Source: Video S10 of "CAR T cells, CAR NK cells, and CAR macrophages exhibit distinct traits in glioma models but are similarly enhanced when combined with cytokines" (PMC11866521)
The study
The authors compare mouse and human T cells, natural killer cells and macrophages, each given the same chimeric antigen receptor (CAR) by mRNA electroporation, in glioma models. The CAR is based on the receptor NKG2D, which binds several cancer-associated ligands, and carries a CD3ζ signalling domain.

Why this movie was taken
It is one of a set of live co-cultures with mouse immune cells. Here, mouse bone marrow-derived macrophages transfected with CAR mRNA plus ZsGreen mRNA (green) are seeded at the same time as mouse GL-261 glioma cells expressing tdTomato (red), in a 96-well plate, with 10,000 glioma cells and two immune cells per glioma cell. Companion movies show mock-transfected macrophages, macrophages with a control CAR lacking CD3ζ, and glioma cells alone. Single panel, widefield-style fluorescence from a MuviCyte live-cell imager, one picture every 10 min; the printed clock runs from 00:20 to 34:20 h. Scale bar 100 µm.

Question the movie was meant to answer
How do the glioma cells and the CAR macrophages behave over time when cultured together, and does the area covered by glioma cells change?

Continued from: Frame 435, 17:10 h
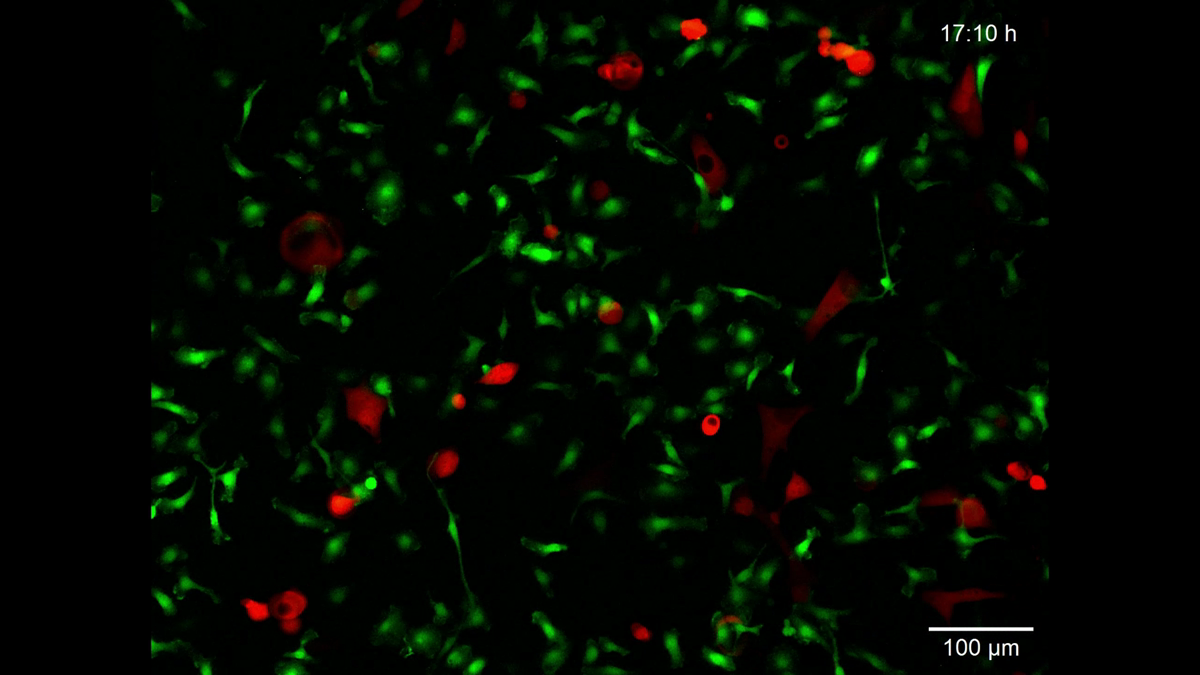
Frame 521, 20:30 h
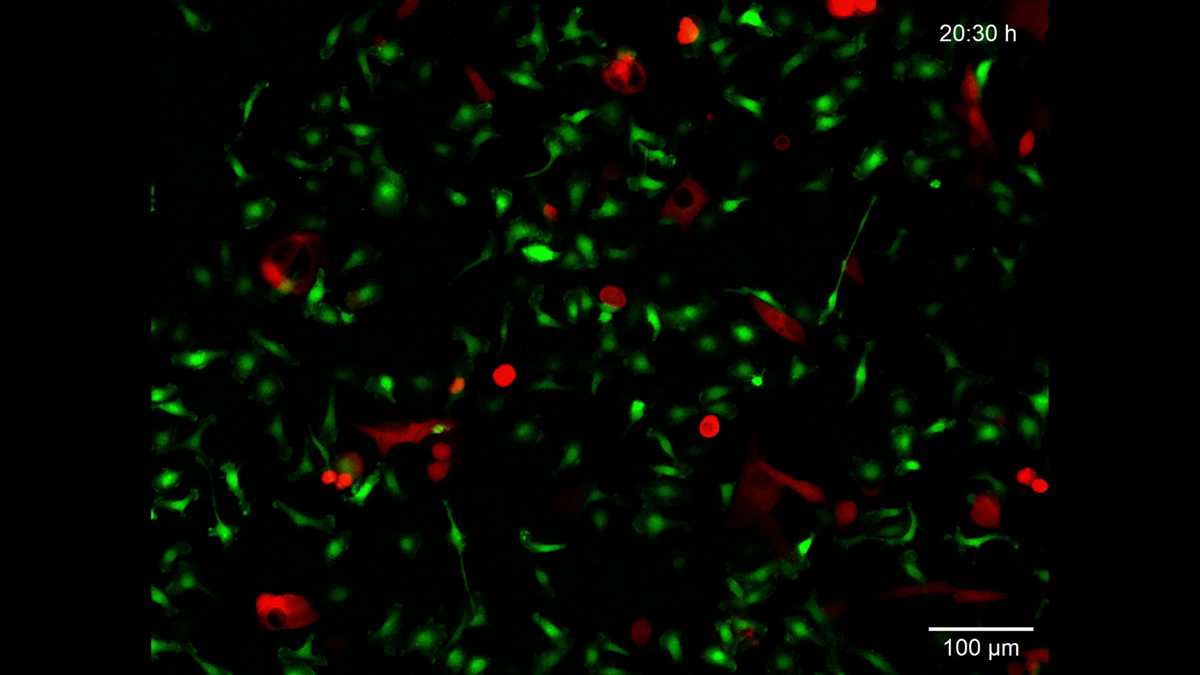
The glioma cells now look able to divide as well as spread, despite the macrophages around them. In the lower left, one in a tight macrophage group resolves into a dim body and a bright one; the bright body moves out by 19:20, then becomes two small, equal spheres by 20:00. Nearby, the cell long probed by the stretched macrophage comes free by 17:50, elongates, broadens by 20:00 and is replaced by two similar round bodies by 20:30. Paired equal products suggest mitosis, though separating neighbours or apoptotic pieces remain possible. The nearly nine hours of contact before release therefore did not stop this cell from remodelling normally.

The adjacent angular cell pulls in concave edges and elongates to about 100 µm, as in polarised migration. Another right of centre compacts by 18:20, then stretches again beside a macrophage, so retraction need not mean death. One left of centre rounds by 18:20 and stays round.

Vacuolation also looks survivable: one hollow largely fills in, another cell flattens around its own. No further engulfment is clear.

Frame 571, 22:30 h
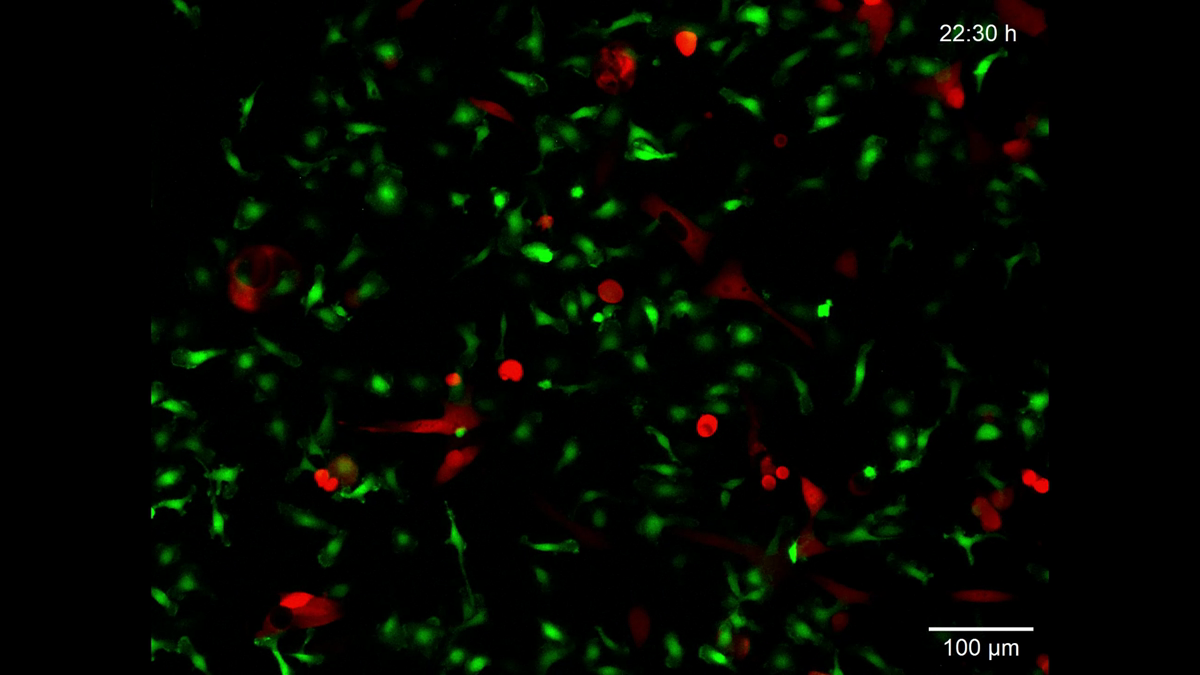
The glioma cells are still spreading and migrating, and the clearest loss of shape here belongs to a macrophage. In the lower left, the paired spheres cluster as three lobes by 21:10, then flatten into an elongated, overlapping body by 21:40. This argues against apoptotic pieces and fits daughters re-spreading, although incomplete separation is possible. The other equal pair there stays round beside a macrophage, so its fate is open.

The neighbouring polarised cell broadens its front and thins its tail, carrying a compact ZsGreen body that could be a small macrophage, an attached fragment or material taken up by the glioma cell. Right of centre, another becomes triangular with a trailing tail.

The long stretched macrophage there collapses between 21:40 and 22:10 into a bright, lobed body, probably by detaching or dying; its glioma neighbour survives.

Below, part of the large flat complex rounds up by 21:40 and yields small spheres by 22:30, through division or fragmentation. The upper vacuolated cell becomes increasingly partitioned, probably stressed. Tumour killing remains unproven.

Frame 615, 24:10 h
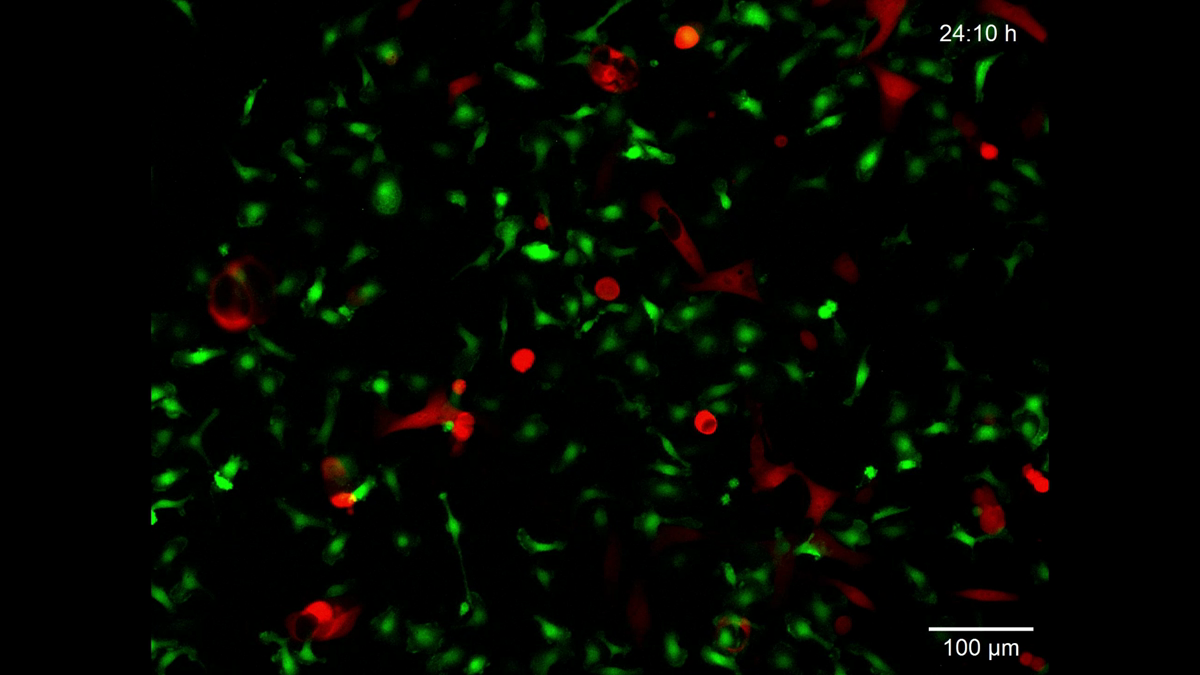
The glioma cells keep crawling and re-spreading, while a macrophage engages one of them strongly. In the lower left, the close pair of spheres becomes one body by 23:20. A macrophage then presses against it, and from 23:40 their signals overlap at the junction while the glioma cell elongates toward it, with a small piece beside it at the end. This could be pulling or nibbling (trogocytosis), but overlap alone could produce the shared signal, and the cell is not engulfed.

Right of centre, the small spheres cluster by 23:00 and flatten into an angular body, favouring division over apoptotic fragmentation. The neighbouring triangular cell loses its trailing tail, leaving a compact tdTomato body, probably a shed tail or a separate small cell. Near the upper right, a cell rounds by 23:20, then re-spreads.

The compact ZsGreen body carried by the polarised cell separates from it and borders a second glioma cell, arguing against my suggestion of uptake. Macrophage-mediated killing is still not visible.

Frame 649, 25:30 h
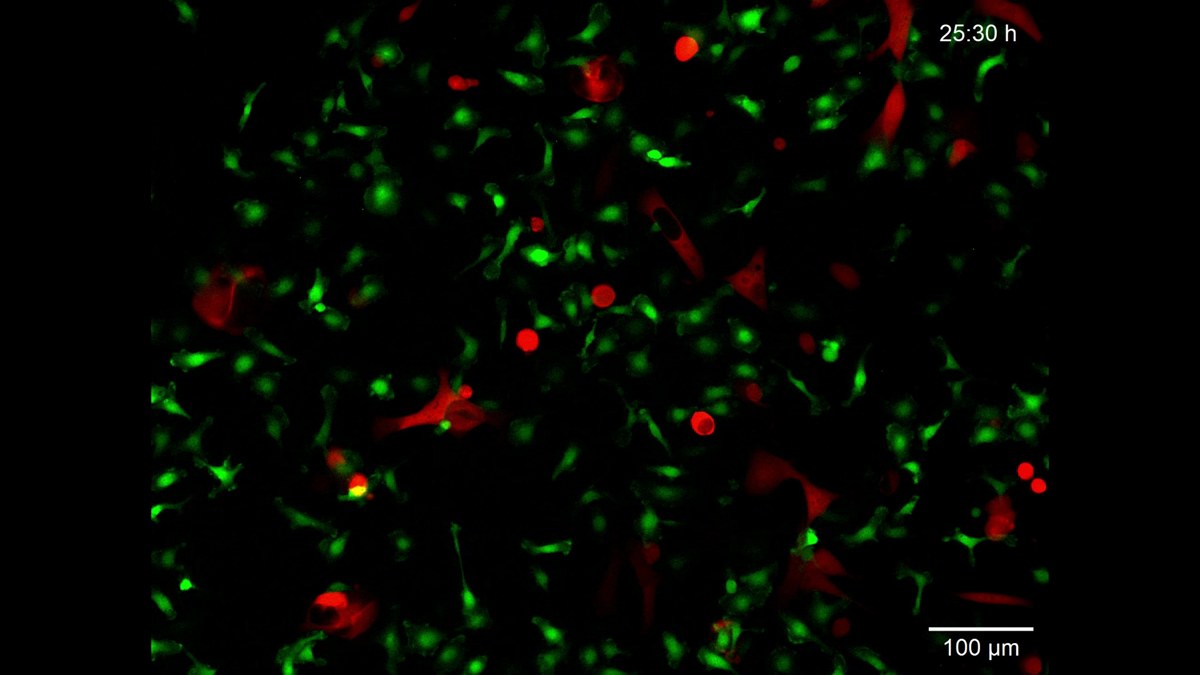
The macrophages now grip some glioma cells firmly, though without engulfing them, and most tumour cells keep adhering. In the lower left, the gripped glioma cell rounds up by 24:20, and the macrophage, stretched before, shortens onto it. Their overlap then shifts around the body but persists to 25:30. That favours a firm, perhaps NKG2D-stabilised hold and possible nibbling over passing contact, but the tdTomato body remains large. Near the lower edge, a thin tdTomato ring that encloses a macrophage holds its shape to 25:10, then breaks within about ten minutes into patches beside macrophages, consistent with a large vacuole collapsing over them or with breakdown of the cell.

In the upper left, a glioma cell rounds rapidly and then forms a small knobbed tail, through blebbing, fragmentation or division.

Others thrive: compact lobes on the polarised cell flatten by 24:50, a round upper-right cell spreads, and a right-edge cluster resolves into two equal spheres, possibly daughters. A strand again crosses the giant cell, which stays intact.

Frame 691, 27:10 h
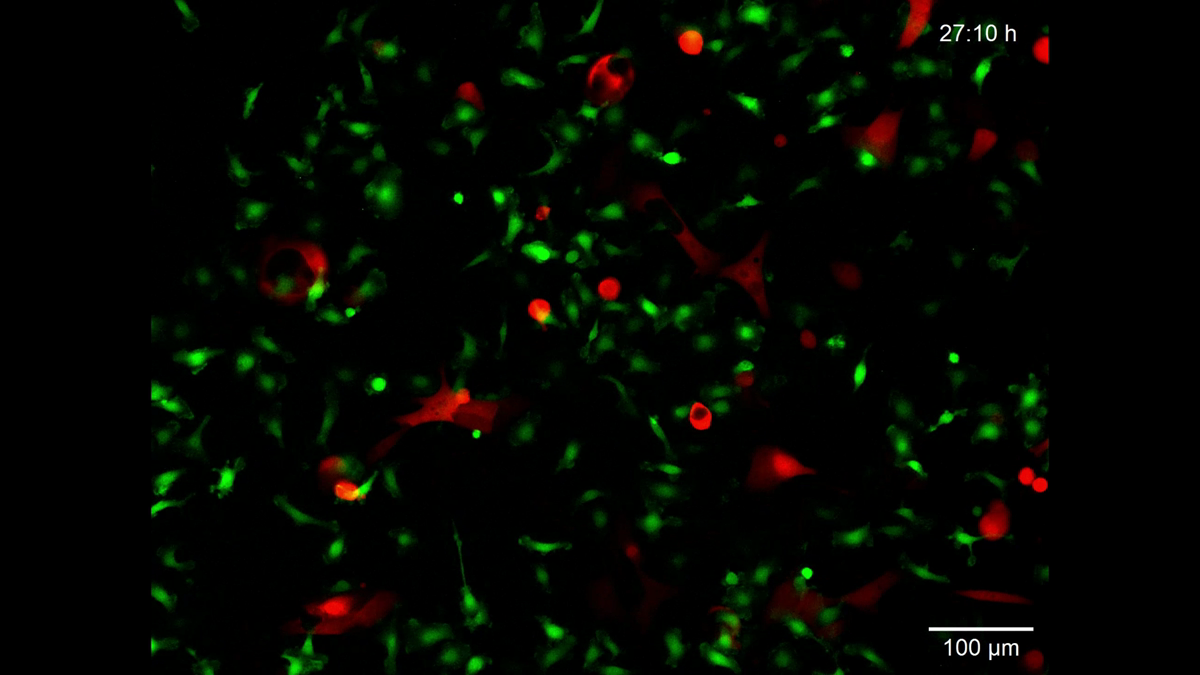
Glioma cells keep shifting between rounded and spread states, while several macrophages lose their spread shape. The knobbed upper-left glioma cell passes through a two-lobed form and flattens beside a macrophage by 27:10, which argues against my fragmentation reading. The lower-left vacuolated cell loses its clear hollow and flattens too. In contrast, the large curved cell right of centre pulls in its long arm by 26:00 and compacts, and a flat cell at the upper right gives way to a bright sphere by 26:30, through mitotic rounding or detachment. The broken ring near the lower edge re-forms a crescent by 25:50 and thins to patches again by 27:10, so vacuole collapse and refilling fits better than uptake at first, though its fate is open. The small central tdTomato body turns knobbed from about 26:30, a possible sign of dying.

Several macrophages become small, bright spheres, one by 25:50 that stays so, suggesting detachment or early death without showing its cause. Others remain engaged: one overlaps a round glioma cell left of centre from about 26:00, while the lower-left macrophage extends again without having engulfed its target.

The giant cell's septum becomes Y-shaped, then opens into one ring-bounded hollow as the cell moves about 75 µm, probably drifting. Tumour killing remains unproven.

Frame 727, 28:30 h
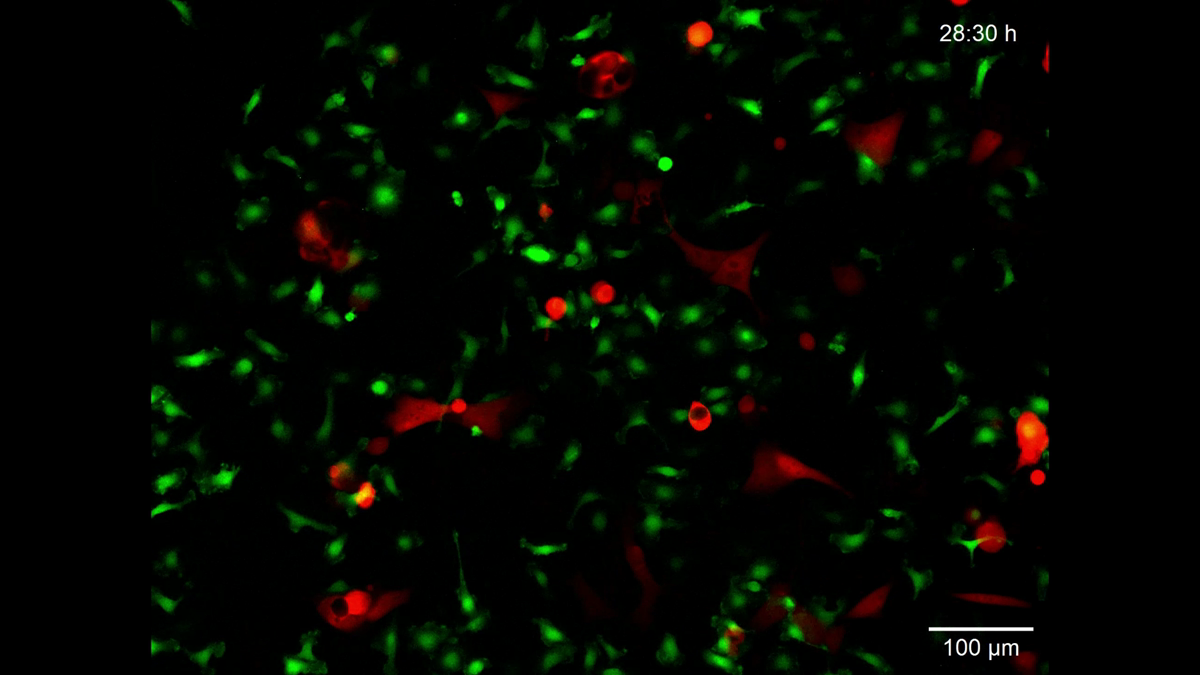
The glioma cells keep reshaping and crawling, while the giant cell shows its most abrupt decline. Its single hollow gives way within ten minutes to a mottled body, then to crumpled patches by 28:30. Vacuole collapse or membrane failure could do this, but it has reinflated before, so death is not established. The lower-left cell regains a sharp hollow by 27:20, so its vacuolation is reversible.

The central flat complex narrows by 28:00 into two bodies joined by a thin bridge, probably cells separating or one stretched by opposing adhesions. The formerly knobbed upper-left cell becomes a flat triangle away from its macrophage, whereas a flat cell near the middle turns lacy.

At the lower right, a macrophage extends a process across a glioma cell that becomes rounder, and a small tdTomato body overlapping ZsGreen appears alongside, a candidate for nibbling or stacking. The lower-left gripped target remains large.

Two compact macrophages re-extend by 28:20, so such rounding is reversible for some. The one that has been a compact sphere since 25:50 instead becomes two-lobed by 28:20, through blebbing or a late division.

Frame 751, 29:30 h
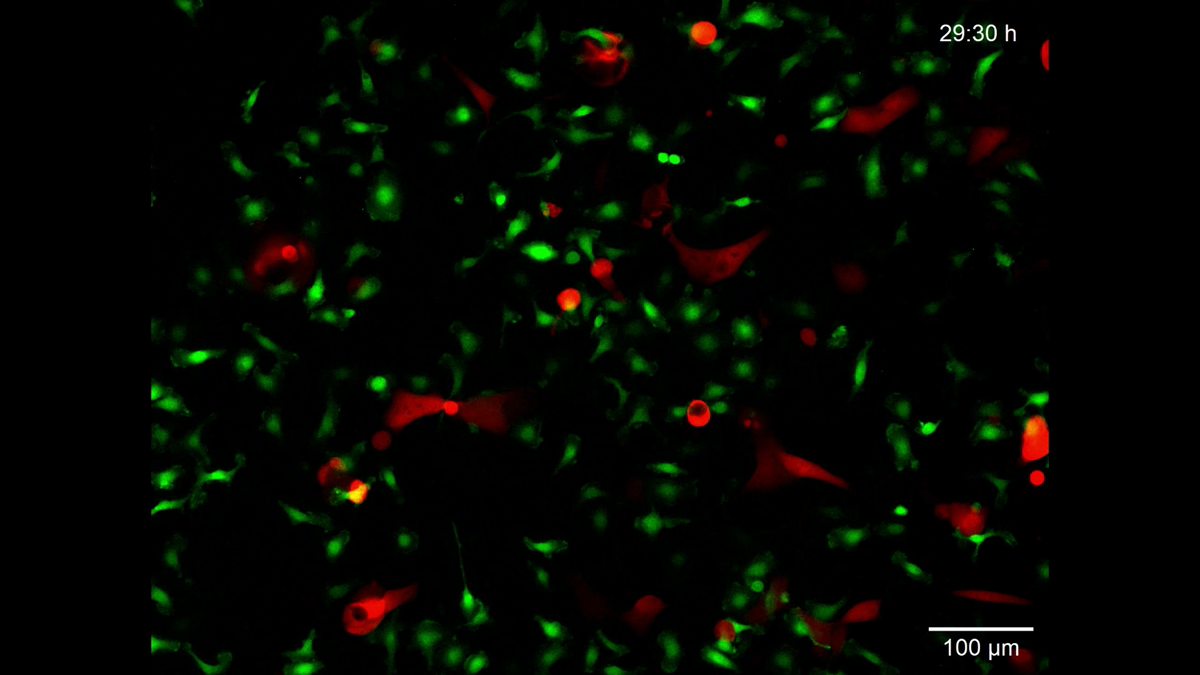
The giant glioma cell has survived its apparent collapse, while a macrophage has probably died. The giant cell's crumpled patches give way by 29:00 to a dim body with a compact bright one, and by 29:30 a round shell has reformed about 40 µm away, probably through vacuolar reinflation during drift. Its dimness still allows thinning or cytoplasm loss.

The macrophage that had been compact since 25:50 and then two-lobed loses most of its ZsGreen between 28:30 and 28:50, leaving a dim, motionless remnant. Sudden loss of a soluble protein fits membrane rupture after apoptosis; no glioma cell touches it, so the death need not involve the tumour. Another bright, round macrophage elongates by 28:50 and becomes two equal, smaller spheres by 29:00. Division is plausible, since bone marrow-derived macrophages can proliferate in M-CSF, but apoptotic splitting is not excluded.

The glioma cells keep remodelling: the upper-left triangle becomes a spindle, the upper-right cell lengthens, and the one right of centre sends an arm toward a small body. A lower flat cell instead retracts by 29:00, and the small central tdTomato body splits into clearer lobes.

At the lower right, the macrophage process slips to the glioma cell's edge as that cell becomes lobed, so contact did not proceed to engulfment. The lower-left grip shifts across its target, which stays large.

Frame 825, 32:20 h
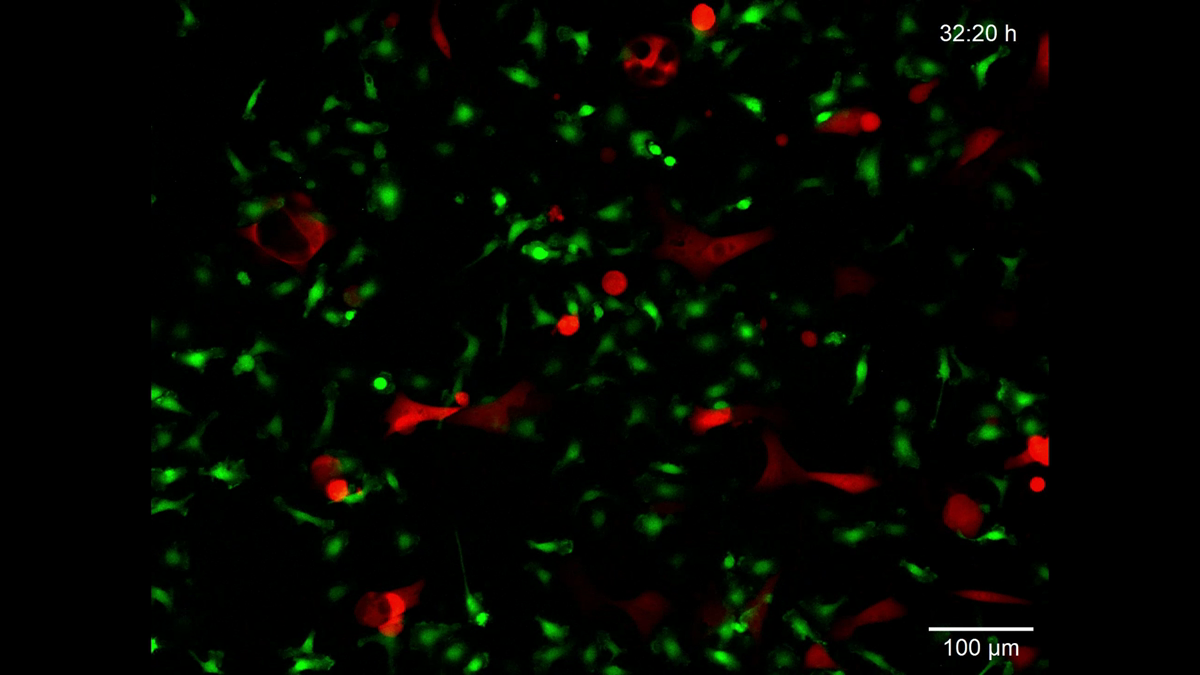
The glioma cells keep recovering from vacuolation and rounding, and the macrophages still do not clear them. The vacuolated cell right of centre holds a sharp hollow until 30:50, spreads around it by 31:50, then fills in as a flat body beside macrophages, so its vacuole was survivable. The giant cell, again a ring around a large hollow, gains angular, apparently adhesive corners, while the upper vacuolated cell rounds with several hollows. The lacy cell near the middle becomes a continuous sheet beside its curved neighbour, probably re-spreading or overlapping it.

Centrally, another cell retracts its tail by 30:50 and stays spherical, through detachment or slow mitotic rounding. Its neighbour, overlapped by a macrophage since about 26:00, emerges intact; overlap on the lower-left target also fades. The small lobed tdTomato body stays knobbed throughout, as a dying cell or its debris would, but macrophages leave it uncleared.

The paired macrophage spheres have not flattened after more than three hours, which weakens my division reading and makes apoptotic splitting more plausible.

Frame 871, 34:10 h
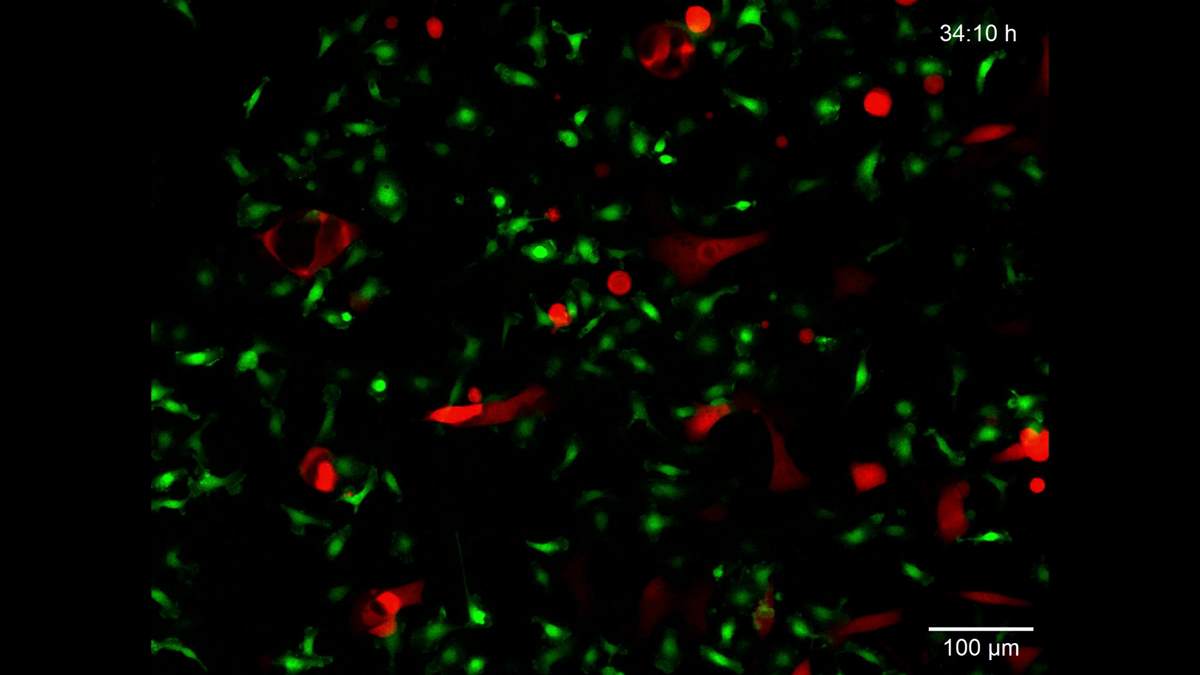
The glioma cells end the movie still cycling between adhesion and rounding, without visible field-wide clearance. An upper-left spindle rounds by about 33:30, and an upper-right flat cell absorbs its round neighbour's outline by 33:00, then becomes one bright sphere by 33:30. Mitotic rounding or detachment could explain either. Right of centre, a bright arm separates from the curved dim cell and shortens into a compact body, probably a separate cell. At the lower right, the lobed round cell elongates.

The central bridged bodies slide into a sharply bordered overlap, favouring two cells over one stretched cell. A septum now stands out across the giant cell's hollow, and the cell keeps its adhesive corners.

Macrophages still clasp a central round cell without engulfing it. Near the lower edge, a macrophage lies across a flat glioma cell that narrows to a diamond shape; their shared signal is most simply overlap, not uptake. CAR decay might limit later killing, but only the companion movies and area measurements can test for a CAR-specific effect.

